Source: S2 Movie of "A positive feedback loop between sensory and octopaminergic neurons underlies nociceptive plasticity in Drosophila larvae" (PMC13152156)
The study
The authors use light to activate class IV dendritic arborization (C4da) neurons, the larva's nociceptive sensory neurons, repeatedly during development, and test how this earlier experience affects later escape behaviour and neuron activity.

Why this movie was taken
It is a representative recording from a previously stimulated larva; S1 Movie is the naïve counterpart. C4da neurons express the light-gated channel CsChrimson and the calcium indicator GCaMP6s (brighter when calcium rises). In this experiment, earlier stimulation was sporadic light activation from 96 to 120 h. An intact, mechanically restrained third-instar larva is imaged by two-photon microscopy in one focal plane, in the dendritic field near the soma, while 620-nm light activates the same neurons (ten 30 ms pulses over 1 s). Single panel; colour shows signal level on a printed 0 to 16 scale with no unit (possibly ∆F/F0, unsure). Scale bar 10 µm. Processed recordings run at 10 frames per second; this file's timing, light intensity and stimulus frame are not given.

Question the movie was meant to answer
Does the GCaMP6s signal of a C4da neuron in a previously stimulated larva change during the recording, and if so where, when and by how much?

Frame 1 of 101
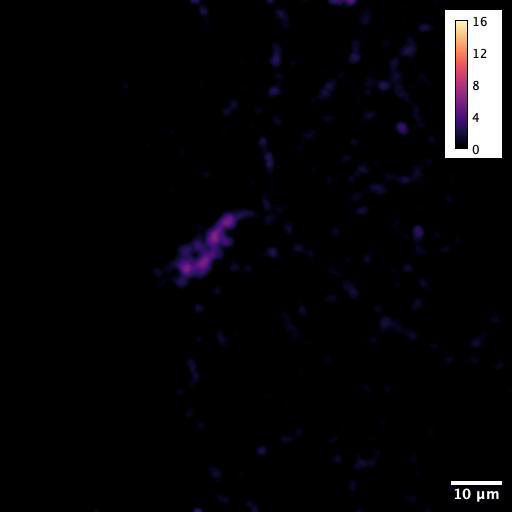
The neuron in view is a C4da nociceptor, which spreads a branched dendritic arbor beneath the larval epidermis and sends an axon to the ventral nerve cord. In other work, harsh touch, heat or short-wavelength light opens channels in these dendrites and drives firing. The modes differ: noxious heat evokes a large dendritic calcium rise through L-type voltage-gated channels and escape rolling, whereas blue light evokes neither, only weaker firing and turning away (PMC4786431). Here CsChrimson bypasses the sensory channels: 620-nm light lets cations in directly, and GCaMP6s reports the calcium that follows. The test is whether a neuron already activated sporadically from 96 to 120 h still responds, and in which compartments.

For now the cell looks quiet. The strongest GCaMP6s signal, about 4 to 6 on the scale, fills an elongated body roughly 15 µm long that tapers into a thin process, probably the soma and a proximal neurite; a small dim pocket inside may be the nucleus, from which this indicator is largely excluded. The dendrites show only as faint, broken segments at about 1 to 3, because resting calcium is low and one focal plane cuts through thin branches. The soma's lead may reflect its larger volume of indicator rather than higher calcium, and one frame cannot establish a baseline or show whether light has arrived.

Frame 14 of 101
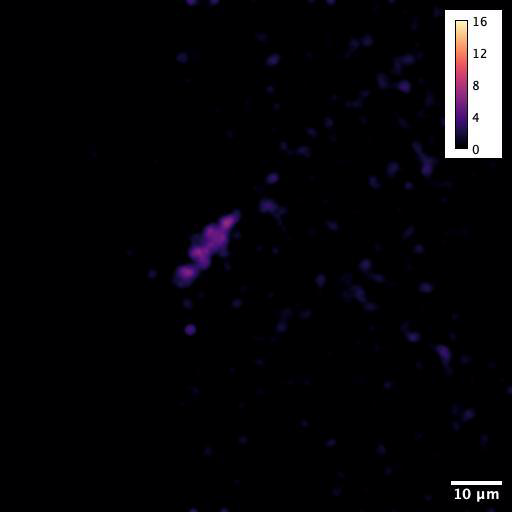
The C4da neuron is still at rest: no lasting calcium rise has appeared in the soma or dendrites, so this stretch serves as a baseline. The soma's GCaMP6s signal stays within about 4 to 8, with its strongest patches shifting from one end of the cell body to the other and back, and dendritic segments remain at about 1 to 3. The proximal neurite signal rises briefly to around 4 to 5 near frame 10 but has faded by frame 12. If frames are about 0.1 s apart, that is fast for GCaMP6s, which in other neurons decays over several hundred milliseconds or more, so photon noise or slight movement through the focal plane is likelier than a local calcium event.

The dim pocket I took for a possible nucleus does not hold its place, so that identification should be dropped. Either CsChrimson has not yet been activated, or any response is too small to see here.

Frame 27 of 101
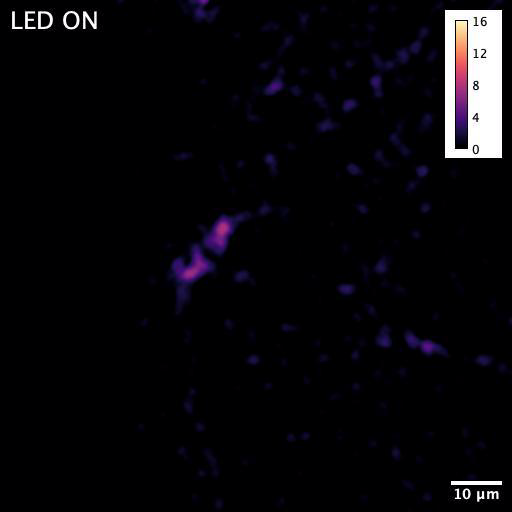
The C4da neuron is just now being driven: the "LED ON" label is absent at frame 25 and appears at frame 26, so CsChrimson channels should be opening, but no calcium rise stands out through frame 27. The soma's GCaMP6s signal remains at about 4 to 8, patchy as it was before the light, and was at its dimmest in frame 26. A short dendritic segment away from the soma reaches about 4 at frame 27, but a similar faint line was visible at frame 23, so it cannot be credited to the light.

This lag is expected. CsChrimson opens within milliseconds, but calcium must then enter, probably largely through voltage-gated channels, and in other neurons GCaMP6s takes a hundred milliseconds or more to brighten. If frames are 0.1 s apart, only the first one or two pulses have arrived after two labelled frames; a longer frame interval would mean more.

The label also settles the earlier doubt: the fluctuations up to frame 25 preceded stimulation and set the noise a real response must exceed.

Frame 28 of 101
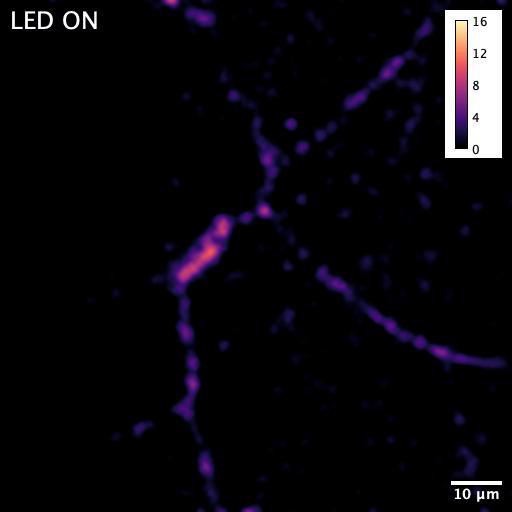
The C4da neuron is now responding: within one frame, GCaMP6s brightens in the soma and in several dendrites at once, as expected if calcium enters along the whole arbor. The soma fills in as a continuous body, with patches at about 9 to 11, above its 4 to 8 baseline. The first branch point reaches about 8, and dendrites that were broken specks at 1 to 3 become traceable at about 4 to 6 over tens of micrometres. The short segment seen at frame 27 lies on one of these.

CsChrimson in the membrane probably depolarises soma and dendrites together, opening voltage-gated calcium channels locally; calcium diffusing out from the soma would be too slow. One frame cannot show which compartment led. The beading may reflect noise or branches leaving the focal plane. Stray LED light is unlikely, since the background between branches stays dark, but a focus shift is excluded only if the rise persists. Earlier stimulation has not abolished this neuron's response.

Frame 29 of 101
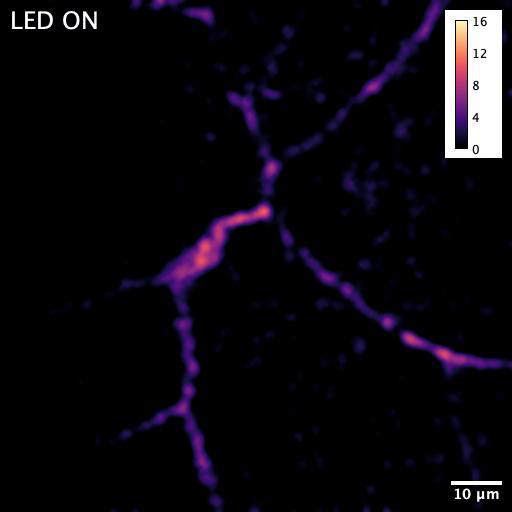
The C4da neuron's calcium response is still building, now mainly in the dendrites. The neurite joining the soma to the first branch point goes from separate beads at about 4 to a continuous process at about 9 to 10, and a stretch about 45 to 50 µm from the soma in a straight line rises from about 5 or 6 to 9 or 10. Other branches fill in at about 4 to 6, and fine side branches become traceable. The soma's peak stays near 10, so it shows no clear further rise.

Thin neurites have more membrane per volume, so the same influx probably raises their calcium faster. The distant stretch outshines the dendrite between it and the branch point, which fits local entry better than spread from the soma, though that dimmer part may lie out of focus.

A second frame of widespread gain makes a focus shift alone less likely, but the soma's changed outline suggests some movement, so individual branch differences remain uncertain.

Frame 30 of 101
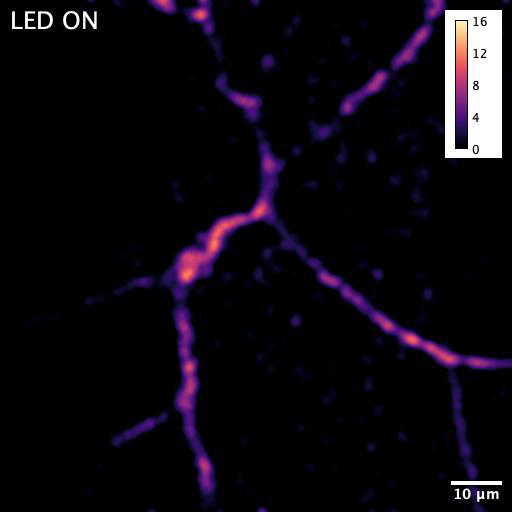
The C4da neuron's calcium is still climbing while the "LED ON" label remains, and the strongest gains are now in dendrites that lagged a frame ago. The dendrite leaving the soma's opposite end goes from about 5 or 6 to peaks of 8 to 10, and a distant segment of another branch rises from about 6 to 10. The soma and its proximal neurite edge up to about 11 or 12, a gain close to frame-to-frame flicker at any one spot. The far stretch that led at frame 29 also rises, by about a third along its length, with peaks near 10 or 11. Branches are therefore converging: the soma and most major dendrites are now at roughly 80 to 95% of what they would show at full response if this rise is almost complete.

Each light pulse probably adds calcium before GCaMP6s can decay. Three successive frames of widespread gain make noise or a focus shift alone unlikely. Focus still matters locally: one dendrite loses its faint link toward the branch point while its outer part brightens, so that gap does not show calcium falling.

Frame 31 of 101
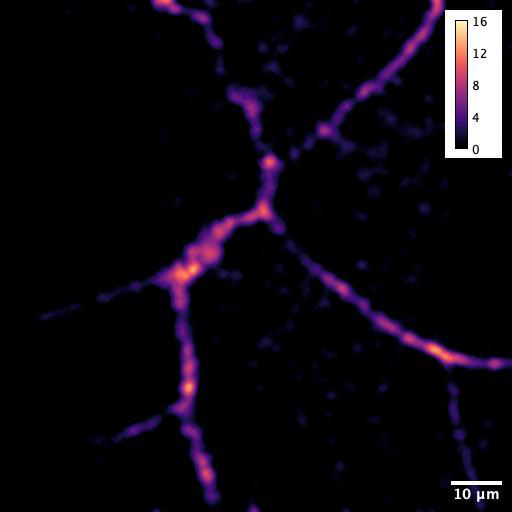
The C4da neuron's calcium is still rising as the light ends: the "LED ON" label has gone, yet GCaMP6s summed over the arbor is about 15% higher than at frame 30. Peaks reach about 12 to 13 in the soma, in the distant stretch and in the dendrite leaving the soma's opposite end. The neurite between soma and first branch point, which filled in early, stays at about 8 to 10, so parts of the cell may be near their maximum while others still climb. CsChrimson closes within tens of milliseconds (about 25 ms for Chrimson; PMC5931537), so the continued rise probably reflects slow calcium binding by GCaMP6s and slow clearance, perhaps with some continued firing.

The branch that had lost its link now reconnects through faint beads, supporting a focus gap; the soma's reshaped outline also suggests movement.

The label lasted exactly five frames, 26 to 30. If it marks the full 1 s train, frames are 0.2 s apart rather than 0.1 s, and the 25 frames before it span 5 s.

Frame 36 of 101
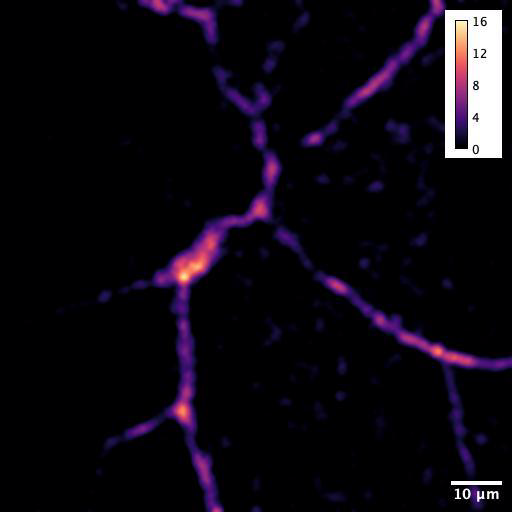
The C4da neuron reaches its calcium maximum just after the light, at about frame 32, and holds a rounded peak before a first small decline. The soma and the dendrites gain together between frames 31 and 32, and by frame 36 both are down by a little under a fifth of their rise. GCaMP6s spots in the soma still reach about 13 to 15, but the signal averaged over the cell body has eased. The dendrite leaving its opposite end flares to about 15 at a branch point in frame 32, then returns to about 11 or 12, so that flare was brief. The neurite joining the soma to the first branch point peaks near 11 at frame 32, is about 9 at frame 34 and only about 6 or 7 from frame 35.

That neurite alone would suggest that thin processes clear first, as their high surface-to-volume ratio could allow, but the dendrites as a group fall no faster here than the soma, so focus may explain it. The branch running outward from the fork just beyond the first branch point joins it continuously at frames 32 to 34, then separates while its outer part stays at about 8, so this gap is probably focus, not a local calcium loss.

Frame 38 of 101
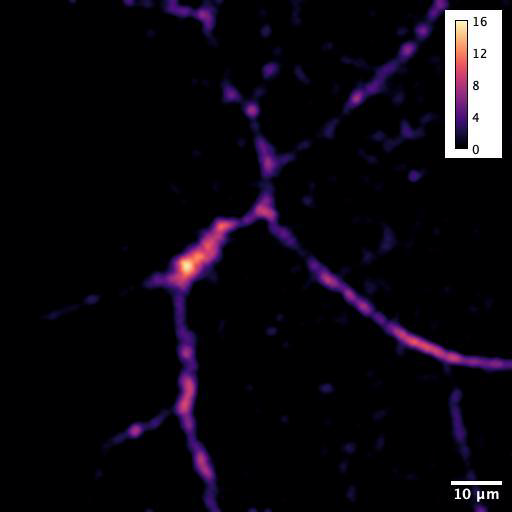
The C4da neuron still holds most of its calcium, but a slow decline is now under way in both dendrites and soma. Averaged over frames 37 and 38, each keeps a little over 80% of its peak rise. GCaMP6s peaks slip from about 12 to 10 both at the branch point on the dendrite leaving the soma's opposite end and in the distant bright stretch. The neurite joining soma to first branch point remains low, at about 5 to 7. The soma swings more than the dendrites: it dips to about 11 at frame 37, then shows a spot near 15 or 16 at its end away from that branch point. A swing of this size in one frame is flicker or movement, so it shows neither renewed firing nor that the soma keeps calcium longer than thin branches.

A branch that was cut off at frame 36 rejoins the arbor at frame 37, at a fork just beyond the first branch point, then fades to faint beads. A focus shift explains this better than calcium refilling the gap. Clearance is slow, probably limited by both calcium extrusion and GCaMP6s unbinding.

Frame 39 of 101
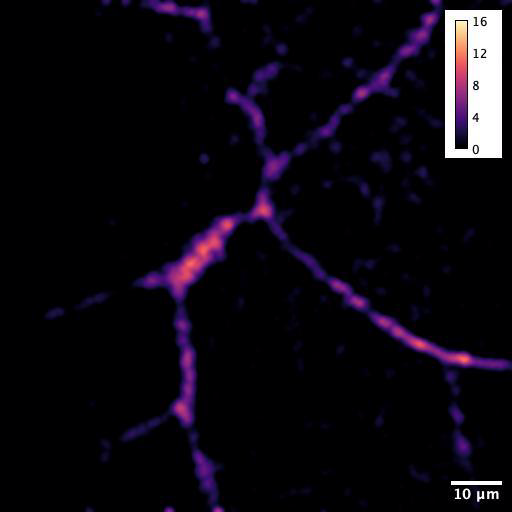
The C4da neuron is still well above rest and continues its slow decline, with soma and dendrites each keeping about 80% of their peak rise. The soma's spot near 15 or 16 is gone after one frame, leaving peaks of about 11, so it was flicker. The soma therefore does not stand clearly apart from the far bright stretch, which still reaches about 10 or 11. The dendrite leaving the soma's opposite end looks weaker, mostly at about 6 to 8 with its branch point near 8 or 9, and the neurite joining soma to first branch point stays low, at about 4 to 5.

The branch that had faded to beads is again traceable to its fork at about 3 to 5, while its outer part is little changed. That again suits small focus shifts better than calcium refilling. The arbor's uneven dimming probably mixes slow extrusion and GCaMP6s unbinding with movement, so one frame cannot rank the compartments.

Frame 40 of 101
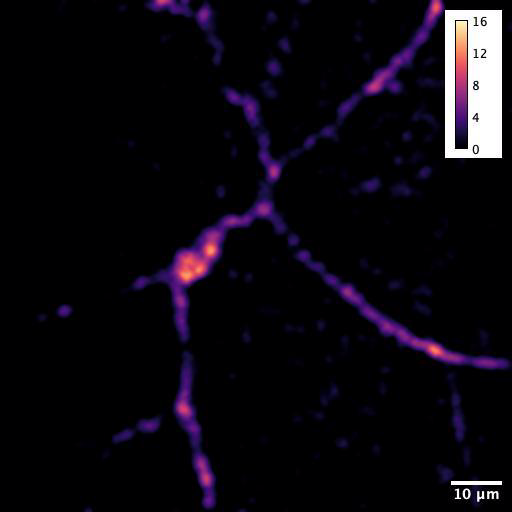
The C4da neuron still holds calcium well above rest, with no step down in the soma and only a slight further loss along the dendrites, which now keep about 70% of their peak rise. GCaMP6s peaks return to about 12 or 13 in the soma, within its recent flicker, but the signal now gathers at the end away from the first branch point while the other end narrows. A cell body would not remodel in one frame, so the focal plane is probably cutting the soma at a slightly different depth.

The same shift probably explains the mixed dendrites. The neurite to the first branch point is little changed at about 5 while the branch point itself falls from about 10 to 7. The far stretch keeps a spot near 11 but is mostly 6 to 8, and the dendrite leaving the soma's opposite end gains a gap while its outer part brightens to about 8 or 9. Slow clearance remains likely, but its order across compartments is unresolved.

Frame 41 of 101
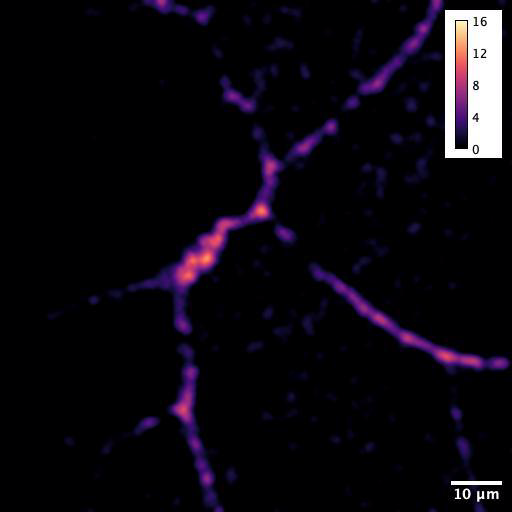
The C4da neuron still holds its calcium well above rest, with no net step down from frame 40. GCaMP6s peaks stay near 12 in the soma, whose signal spreads back along its length toward the first branch point. That branch point rebounds from about 7 to 11, so its fall at frame 40 was not calcium clearance.

Changes elsewhere run in opposite directions. The short link to the next fork fills in from about 3 to 5 or 6. On one branch beyond that fork, the inner part brightens to about 7 while the outer part slips from about 9 to 7; the fork's other branch breaks up. The far stretch keeps peaks near 10 yet loses its beaded connection to the first branch point. Renewed firing should raise neighbouring segments together, so small tilts or shifts of the restrained larva through the focal plane explain this patchwork better. Slow extrusion probably continues underneath, but too slowly to show between neighbouring frames.

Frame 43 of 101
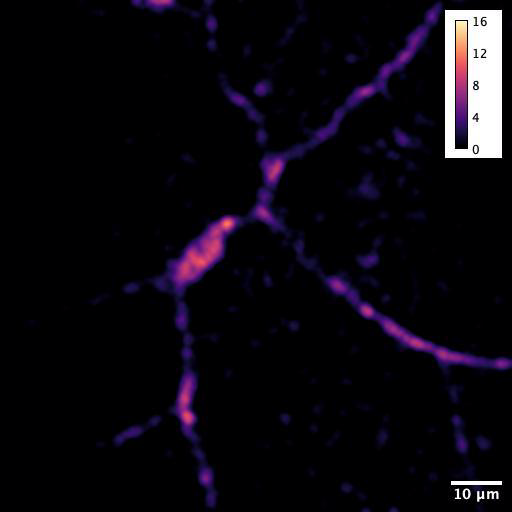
The C4da neuron still holds calcium well above rest, but a slow decline is now clear: soma and dendrites have each lost about a third of their peak rise. The soma's GCaMP6s signal is more even at frame 43, mostly about 9 to 11, with one spot near 12 at the end facing the first branch point. That is below the 12 to 15 seen up to frame 36, and averaging over the whole cell body and over frames 42 and 43 takes the difference beyond flicker, as gradual extrusion should.

Single dendritic sites show no matching wave. The first branch point holds near 11 at frame 42, then drops to about 7, while the next fork falls to about 5 and rebounds to 8 or 9. The neurite to the soma fades steadily from about 6 or 7 to 2 or 3, yet both its ends stay brighter, so it is probably leaving the focal plane. The far stretch slips to about 8 or 9 but regains a faint link to the branch point, showing that its earlier gap was not a calcium-free segment.

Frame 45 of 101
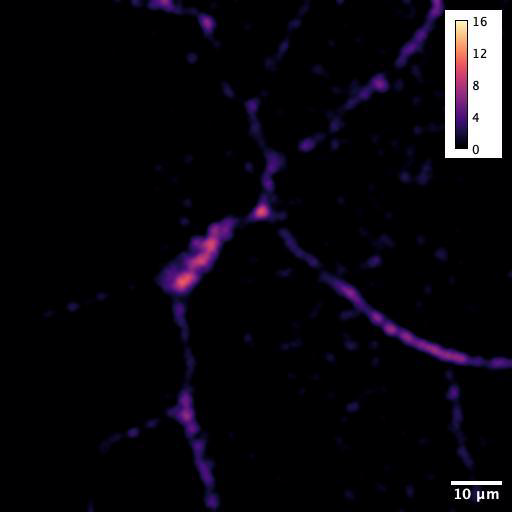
The C4da neuron keeps clearing its calcium, and the slow decline now shows in several places at once. The fork beyond the first branch point drops from about 8 or 9 to 4 and stays there through frame 45. The branch running outward from it falls from peaks near 7 to about 5, and the branch point on the dendrite leaving the soma's opposite end from about 10 to 6. The far stretch eases to about 7. GCaMP6s in the soma flares to about 12 or 13 at frame 44, then settles near 10 or 11.

Against the peak, the soma and the dendrites taken together have each lost perhaps half their rise, but branches differ. The stretch of dendrite just beyond the soma's opposite end keeps only about a quarter, whereas the far stretch keeps about 60%. Since the far dendrite is also thin, surface-to-volume ratio alone does not explain the difference; local pump density, or the first dendrite tilting out of focus, could. Membrane pumps probably lower calcium throughout the cell, with GCaMP6s unbinding slowing the readout. Focus still confuses single sites: the first branch point brightens to about 10 while its neighbours dim, and the outward branch breaks into pieces.

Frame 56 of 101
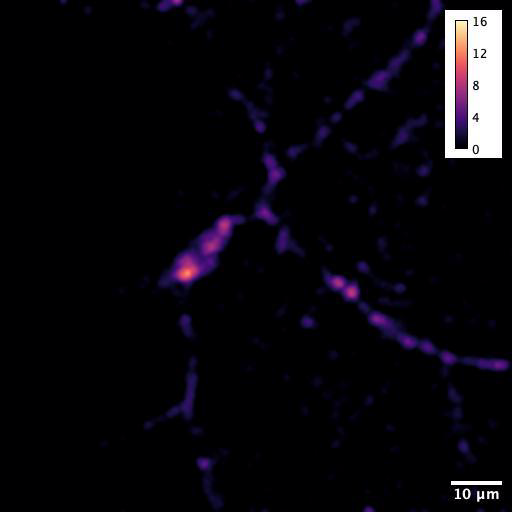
The C4da neuron keeps clearing calcium, and about a third of the peak rise remains in both soma and dendrites by frame 56. GCaMP6s in most of the soma is about 6 to 9, just above its resting range; spots near 11 at frame 54 and 13 at frame 56 follow a dip to about 8 or 9 at frame 52 and have no counterpart in the dendrites, so they look like flicker rather than renewed firing. The first branch point has mostly stayed at about 4 to 6 since frame 47, so its peak at frame 45 did not last. The dendrite leaving the soma's opposite end fades to about 3 or 4, apart from one brief bead near 7 or 8. The far stretch holds peaks of 8 or 9 through frame 52, then is mostly 5 or 6.

Most dendrites remain traceable above their resting 1 to 3, so calcium is still elevated, 2.5 s after the label went off at 0.1 s per frame or 5 s at 0.2 s. Slow extrusion and GCaMP6s unbinding remain the likeliest limits. Local gaps open and close as before, so the far stretch's apparent lag may reflect focus.

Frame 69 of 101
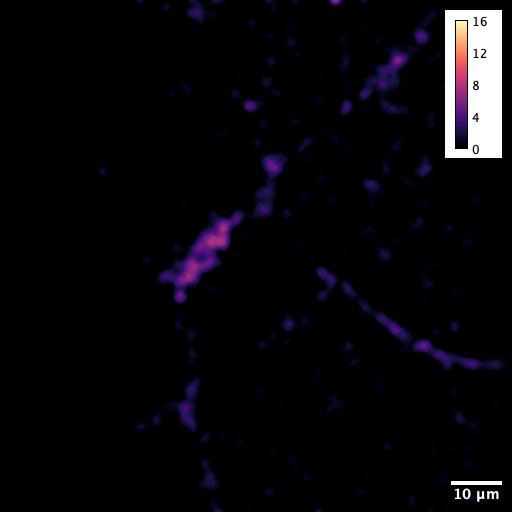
The C4da neuron has cleared most of the light-driven calcium, and its recovery is now a slow tail, with roughly a fifth to a quarter of the rise left. GCaMP6s in the soma is mostly about 5 to 8, overlapping its resting patches, but the cell body as a whole is still brighter than before the light. A spot near 14 or 15 flares at frame 68, at the soma's end away from the first branch point, and is gone at frame 69. The dendrites do not rise with it, so it does not suggest renewed firing. The first branch point falls to about 3, and the far stretch to about 3 to 5. Two beads near 8 or 9 on that stretch at frame 56 are gone by frame 58, so they do not show it retaining calcium longest.

The main dendrites remain easier to trace than before the light, so a small elevation persists. Clearance should slow like this as calcium nears rest, because less remains for pumps to remove. The far stretch links faintly to the first branch point at frame 67 and loses that link by frame 69, again suggesting focus. This previously stimulated neuron therefore makes a large but transient response, with no second rise so far.

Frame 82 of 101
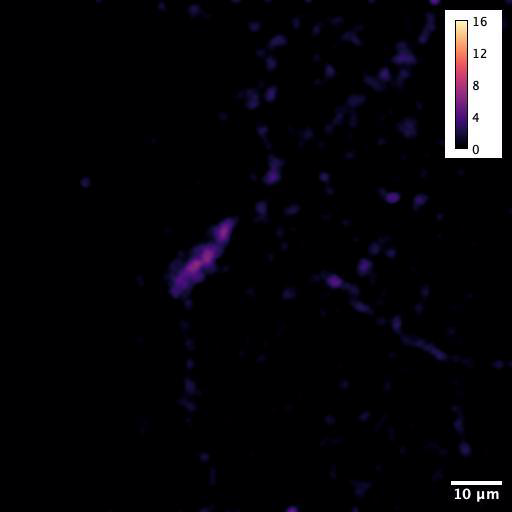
The C4da neuron has nearly returned to rest, with about a tenth of its light-driven GCaMP6s rise left in soma and dendrites by frames 77 to 82. In the soma the remainder is hard to see in any one frame: patches are mostly about 4 to 7 at frame 82, inside the 4 to 8 baseline. Brighter patches near 8 or 9 at frames 71 and 80 do not last, so they give no sign of renewed firing. The far stretch eases from about 3 to 5 down to 2 or 3 apart from one bead near 5, and the dendrite leaving the soma's opposite end is back to broken specks near 2.

The main dendrites nevertheless remain on average brighter and more often traceable than before the light, while the background is unchanged, so calcium is probably still slightly raised; a lasting small focus change could also contribute. The proximal neurite and its branches become traceable at frames 73 and 80 and break up between, which suits focus better than calcium pulses. Extrusion has almost caught up with the influx, about 5 s after the label went off at 0.1 s per frame, or 10 s if the label marks the full train.

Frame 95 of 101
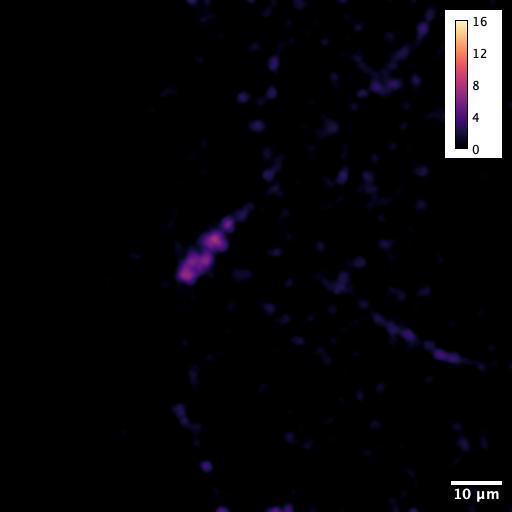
The C4da neuron stays close to rest, with no second rise by frame 95. GCaMP6s in the soma is mostly about 4 to 8, and patches near 9 at frames 88 and 91 do not last, so they are no more than flicker. The far stretch stays near 2 to 4. The proximal neurite and first branch point can be traced faintly at about 2 to 4 from frame 84 to 91, then break up again, which suits focus and noise better than calcium pulses. Averaged over frames, however, the main dendrites keep about a tenth of their light-driven rise, easing to about 7% after frame 91, and the soma keeps about as much. This residue appears in most branches at once, so a slow calcium tail is likelier than one dendrite coming into focus, though a small shift of the whole plane is not excluded.

Extrusion and resting influx are therefore nearly balanced, and the light left no renewed calcium-raising activity visible here; GCaMP6s could miss isolated spikes. This previously stimulated neuron shows a strong response across soma and dendrites, with almost complete recovery. Whether earlier activation changed its size or duration needs comparison with naïve larvae.

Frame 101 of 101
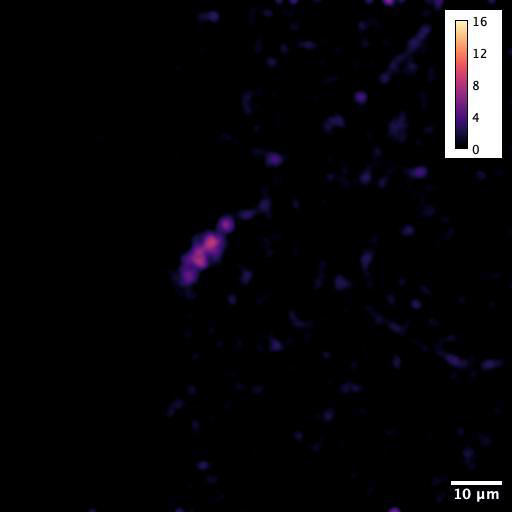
The C4da neuron ends the recording with its soma at rest and only a small residue in its dendrites, and with no new calcium rise through frame 101. GCaMP6s in the soma stays mostly at about 4 to 8; spots near 9 at frame 101 follow a dip to about 5 or 6 at frame 99, so they are flicker. Pieces of the proximal neurite and far stretch come and go at about 2 to 4, little brighter than before the light; averaged over the last five frames, the dendrites retain about 7% of their rise.

The whole response is therefore one light-linked transient. Soma peaks roughly double, to 12 to 15, and the soma's average rises about 2.6-fold. Dendritic peaks rise several-fold, to about 10 to 12 with brief spots near 15. After its maximum at about frame 32, the dendritic signal falls with a time constant near 18 frames and the soma's near 23. The larger proportional rise in dendrites fits their high surface-to-volume ratio, but dim baselines close to the display floor and focus make it uncertain. Because the soma reads 4 to 8 at rest, the scale is probably not conventional per-pixel ∆F/F0, so these values mix calcium with indicator amount. Without a group of naïve larvae, this neuron shows responsiveness, not whether earlier activation strengthened or weakened it.

